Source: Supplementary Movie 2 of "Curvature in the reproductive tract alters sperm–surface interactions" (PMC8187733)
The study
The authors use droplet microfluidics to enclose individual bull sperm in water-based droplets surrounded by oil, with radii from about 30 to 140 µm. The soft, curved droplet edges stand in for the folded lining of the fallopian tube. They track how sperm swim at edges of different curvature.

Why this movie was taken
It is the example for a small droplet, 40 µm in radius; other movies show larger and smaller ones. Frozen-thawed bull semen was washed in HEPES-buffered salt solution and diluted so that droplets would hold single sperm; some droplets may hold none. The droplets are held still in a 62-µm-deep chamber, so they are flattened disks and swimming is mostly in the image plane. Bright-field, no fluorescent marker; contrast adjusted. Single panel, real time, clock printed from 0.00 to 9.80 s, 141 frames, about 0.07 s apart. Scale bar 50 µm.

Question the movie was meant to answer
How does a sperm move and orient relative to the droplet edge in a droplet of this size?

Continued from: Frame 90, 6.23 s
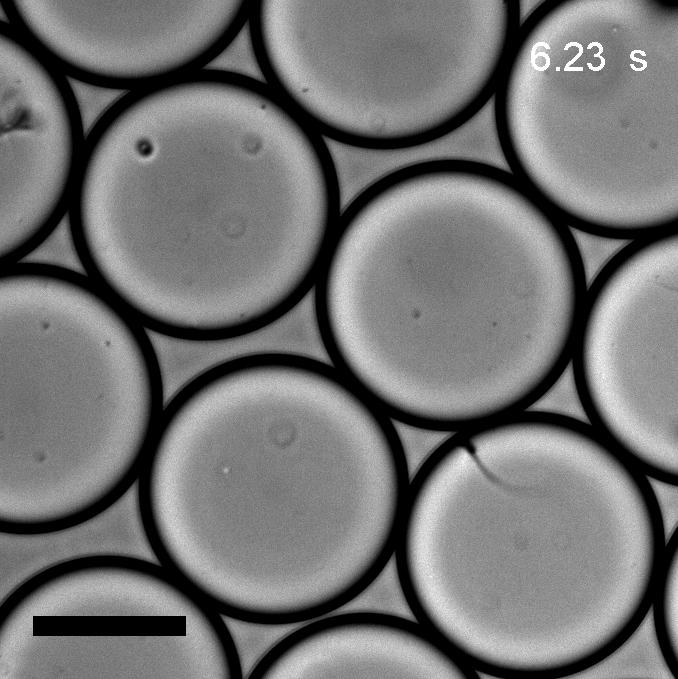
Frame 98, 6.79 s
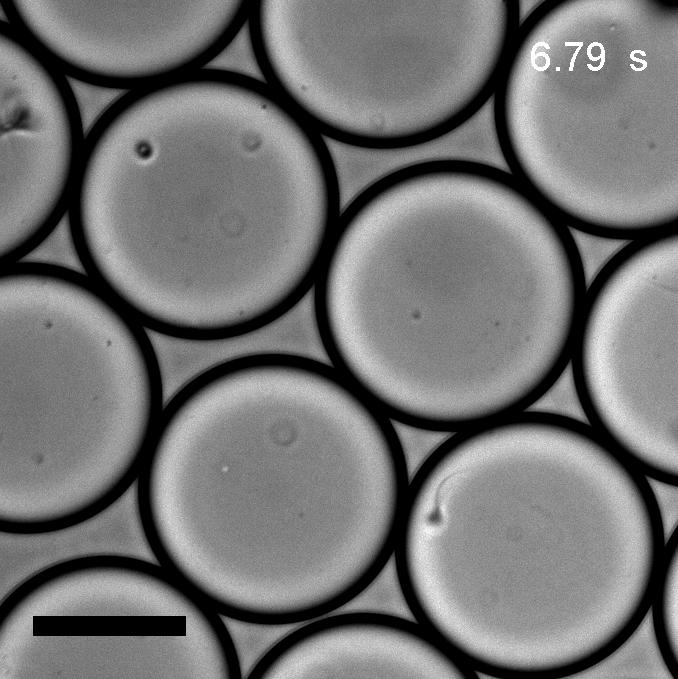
The sperm keeps creeping counterclockwise, and the beat now swings its front from pointing into the wall to lying along it. The head gains about 36-39° of the edge, roughly 24 µm in 0.56 s or about 43 µm/s, close to its usual pace.

The head again rocks as it travels. It moves about 5 µm forward by 6.58 s, when the midpiece bows along the wall, and another 7 µm or so by 6.65 s, although the front then leans only about 20-25° off the perpendicular. At 6.72 s it slips back about 4 µm, and it swings forward 5-7 µm in the last step. The lean of the moment and the step of the head therefore do not match simply, and levering of the head by the bending tail is the likelier cause of these swings.

At 6.30 and 6.44 s over 40 µm of the cell extends inward as a nearly straight chord. Now the head is compact and sits about 5-6 µm inside the rim, aimed along the edge, with the midpiece hooked behind. Similar postures at 2.66 and 6.16 s were brief, so this is probably another roll or tilt rather than an escape.

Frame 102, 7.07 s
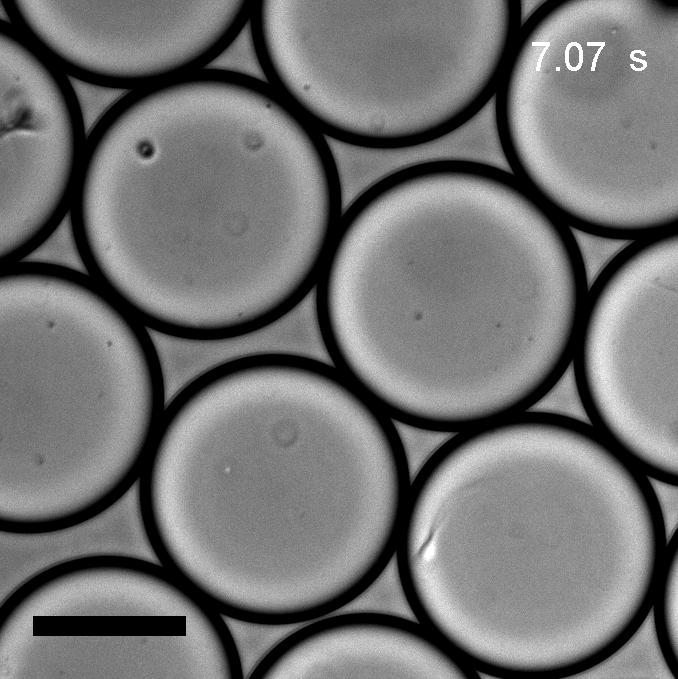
The sperm stays captured and continues counterclockwise: within 0.07 s of its inset posture the head was back in the dark rim, a few micrometres farther on, so that posture was again a passing roll or tilt and not an escape. The head gains about 19-21° of the circumference, roughly 13 µm in 0.28 s or some 45 µm/s.

At 6.86 s the cell points almost straight into the wall. The head gains about 2-3 µm by 6.93 s, holds at 7.00 s with the front about 20° off the perpendicular, then moves about 6 µm as its front swings nearly along the edge, some 70° off. The head and front again swing forward together, and part of the last shift may be rocking.

The tail now bows the same way as the wall, but still reaches inward as it fades. The head alternates between dark and bright from step to step, probably a repeated roll or tilt sampled too slowly to time.

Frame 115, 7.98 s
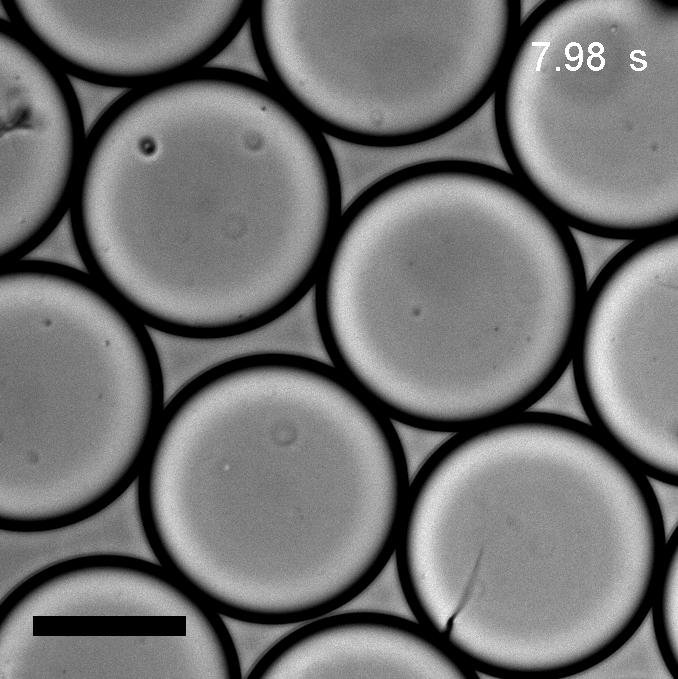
The sperm keeps its counterclockwise course at a slightly slower pace while the beat goes on rocking its head along the wall. The head gains about 45-47° of the edge, roughly 30 µm in 0.91 s or some 33 µm/s, and keeps the ground gained at 7.07 s.

The head does not simply stop and start. It moves some 9 µm forward by 7.28 s and slips back 3-4 µm at 7.35 s as the front turns to the perpendicular. It reaches farther on by 7.56 s, slips back about 3 µm at 7.63 s, advances some 12 µm by 7.77 s, and slips back about 4 µm at 7.84 s before the last advance. The front tips about 20° clockwise at 7.14 and 7.63 s, and lies almost along the wall at 7.70 s. Momentary lean therefore predicts travel poorly; thrust averaged over whole beats probably matters more.

About 50 µm of the cell comes into focus twice, first S-shaped, then nearly straight, as expected of a travelling wave. Both times it crosses the interior while the head stays at the edge.

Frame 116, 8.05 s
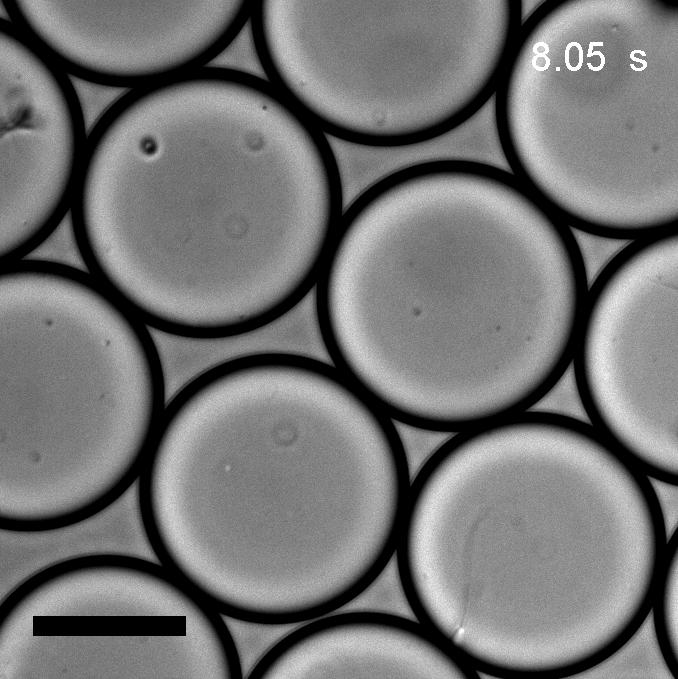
The sperm keeps the ground it gained in the last steps and advances at about its usual pace while its tail passes into another beat phase. The head moves some 4 µm counterclockwise, about 5-7° of the edge. That is roughly 50 µm/s, though a single step carries a large error. Part of the 11 µm gain by 7.98 s had recovered the slip at 7.84 s, so it overstates true travel.

The head now points only about 10° off the perpendicular, while the proximal tail runs at about 25-30°, suggesting a slight bend near the neck. The tail switches from bending slightly away from the wall's curve to bowing the same way, its far end turning toward the droplet's interior. This fits a dynein-driven bending wave, although the stroke is undersampled. About 45 µm of the cell is traceable but faint, so it probably lies slightly out of focus, and the head's change from dark to bright again suggests a roll or tilt.

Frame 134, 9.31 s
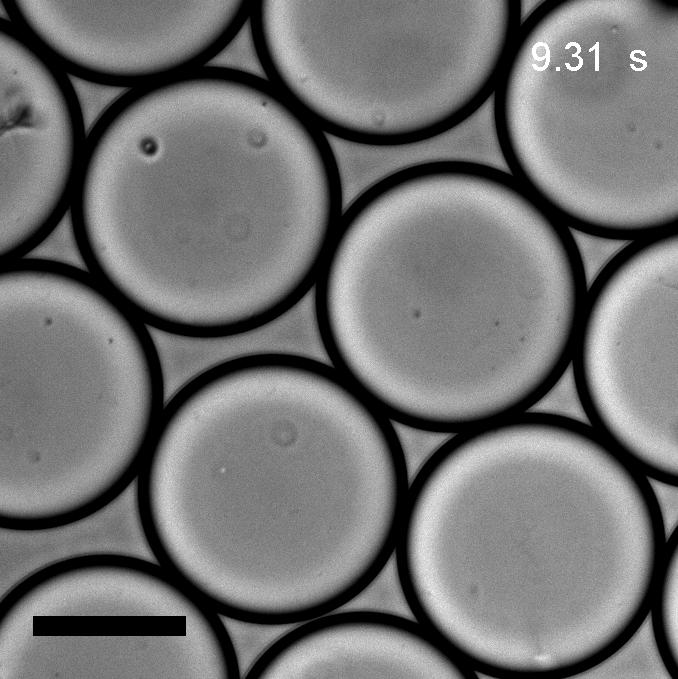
The sperm keeps its counterclockwise course but slows as its average tilt toward the travel direction becomes smaller. The head gains about 46° of the edge, some 30 µm in 1.26 s or roughly 24 µm/s, well below its earlier pace of about 40 µm/s.

At 8.26, 8.47 and 9.10 s the midpiece lies ahead of the head, so the front leans about 30-45° clockwise, as at 1.75 and 5.04 s. The head slips back about 6-7 µm at 8.47 s and 3-6 µm at 9.10 s, and recovers within a step or two. Averaged over these beats the counterclockwise lean is only about 20°, against roughly 30° in the first seconds. This fits less thrust along the wall, though a smaller tilt and a weaker beat could both follow from some other change in the cell. Clockwise tips also occurred while the cell moved at full pace, so they alone do not explain the slowing.

The clockwise postures never turn the cell round. Now the head is a short streak in the rim, about 6 µm farther on than at 9.10 s, with most of the tail out of focus. It has made about 1.5 circuits, always captured.

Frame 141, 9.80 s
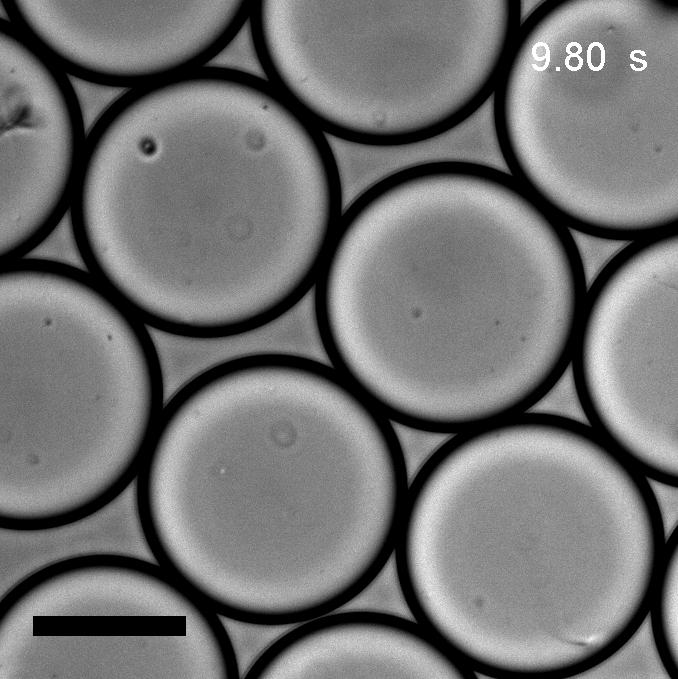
The sperm finishes still captured and moving counterclockwise at its later, slower pace: the head gains about 23-26° of the edge, roughly 15-17 µm in 0.49 s or some 32 µm/s. About 6-7 µm comes in the first step, when the head is compact with a hooked midpiece. It changes little through 9.45 s, pointing almost straight into the wall, before advancing more evenly as the front leans about 20-30°. The final lean, near 50°, brings no clear advance, so momentary lean remains a weak predictor of speed.

At 9.52 and 9.66 s the tail extends inward as a long chord, then hooks as the beat continues. Now the bright head lies a few micrometres inside the rim, and most of the tail is out of focus.

It has made about 1.5 circuits without lasting escape or reversal. In this droplet, the sperm follows the edge with its head usually angled into the wall and its tail in the interior. The tail often bends more tightly than the interface, so stiffness is probably not the limit. More likely the body, averaged over its beat, stays too straight to follow a wall that curves within one body length.

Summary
A bull sperm is driven by dynein-powered bending waves along its tail, and a boundary that curves within less than one body length traps its head. From 0.00 s the head lies at the water-oil interface, with the tail reaching into the droplet. By 9.80 s the head has gone counterclockwise through about 555°, roughly 1.5 circuits, averaging about 37 µm/s, with no lasting escape or reversal. The pace falls from about 42 µm/s in the first 3 s to about 30 µm/s in the last 3 s. On top of this steady drift the beat rocks the head along the wall by a few micrometres, so single steps look like bursts (2.52, 3.50 s) or back-slips (2.59, 3.57, 8.47 s). The front usually leans counterclockwise, but tips clockwise for a single frame about a dozen times, from 0.49 to 9.10 s. The tail changes between straight, arched and S-shaped as the beat continues. Much of the thrust probably holds the head outward while a smaller part carries it round. Forces were not measured.

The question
In this droplet of about 40 µm radius, the sperm follows the edge persistently with its head angled into the wall, not parallel to it. The front averages about 27° counterclockwise of the perpendicular, half the time between about 15° and 40°, and swings widely around that, for example almost straight in at 2.59 s and about 40° at 3.50 s. The long, chord-like tail at 3.01 s shows the body crossing the interior. Near-parallel postures, as at 0.56, 2.66 and 5.95 s, are brief. The movie answers clearly for this one cell. One sperm cannot show variation, and this movie alone cannot show how curvature changes the behaviour. In the same study's movie of a 110-µm droplet, another sperm lies close along the wall as it travels, which fits an effect of curvature. Beat frequency and out-of-plane motion remain unresolved.

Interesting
First, the sperm keeps one direction despite repeated clockwise tilts. This could reflect a chiral or asymmetric beat, or simply its entry angle kept by confinement. The persistence is certain, its cause is not. Scoring direction in many droplets from a known viewing side, and tracking cells after forced reversals, would separate these.

Second, the lean of one moment does not predict the next step, but the lean averaged over about 0.6 s rises and falls with the pace of travel. The lean also tends to recur every nine frames (0.63 s), as expected when a regular beat is sampled too slowly. This suggests that the average tilt sets how much thrust acts along the wall, although a weakening beat could change both. Imaging at several hundred frames per second, with changed viscosity, would test it.

Third, the tail just behind the head often hooks with a radius near 10 µm, so the sperm can bend much more tightly than the wall and still does not lie along it. Probably its beat-averaged shape is too straight for this curvature. The head is often compact and inset in such postures (2.03, 2.66, 6.16, 6.79 s), then returns to the rim, likely a roll or tilt, though rim optics contribute. Fast three-dimensional imaging of labelled cells would show whether roll, bend and contact are coupled.

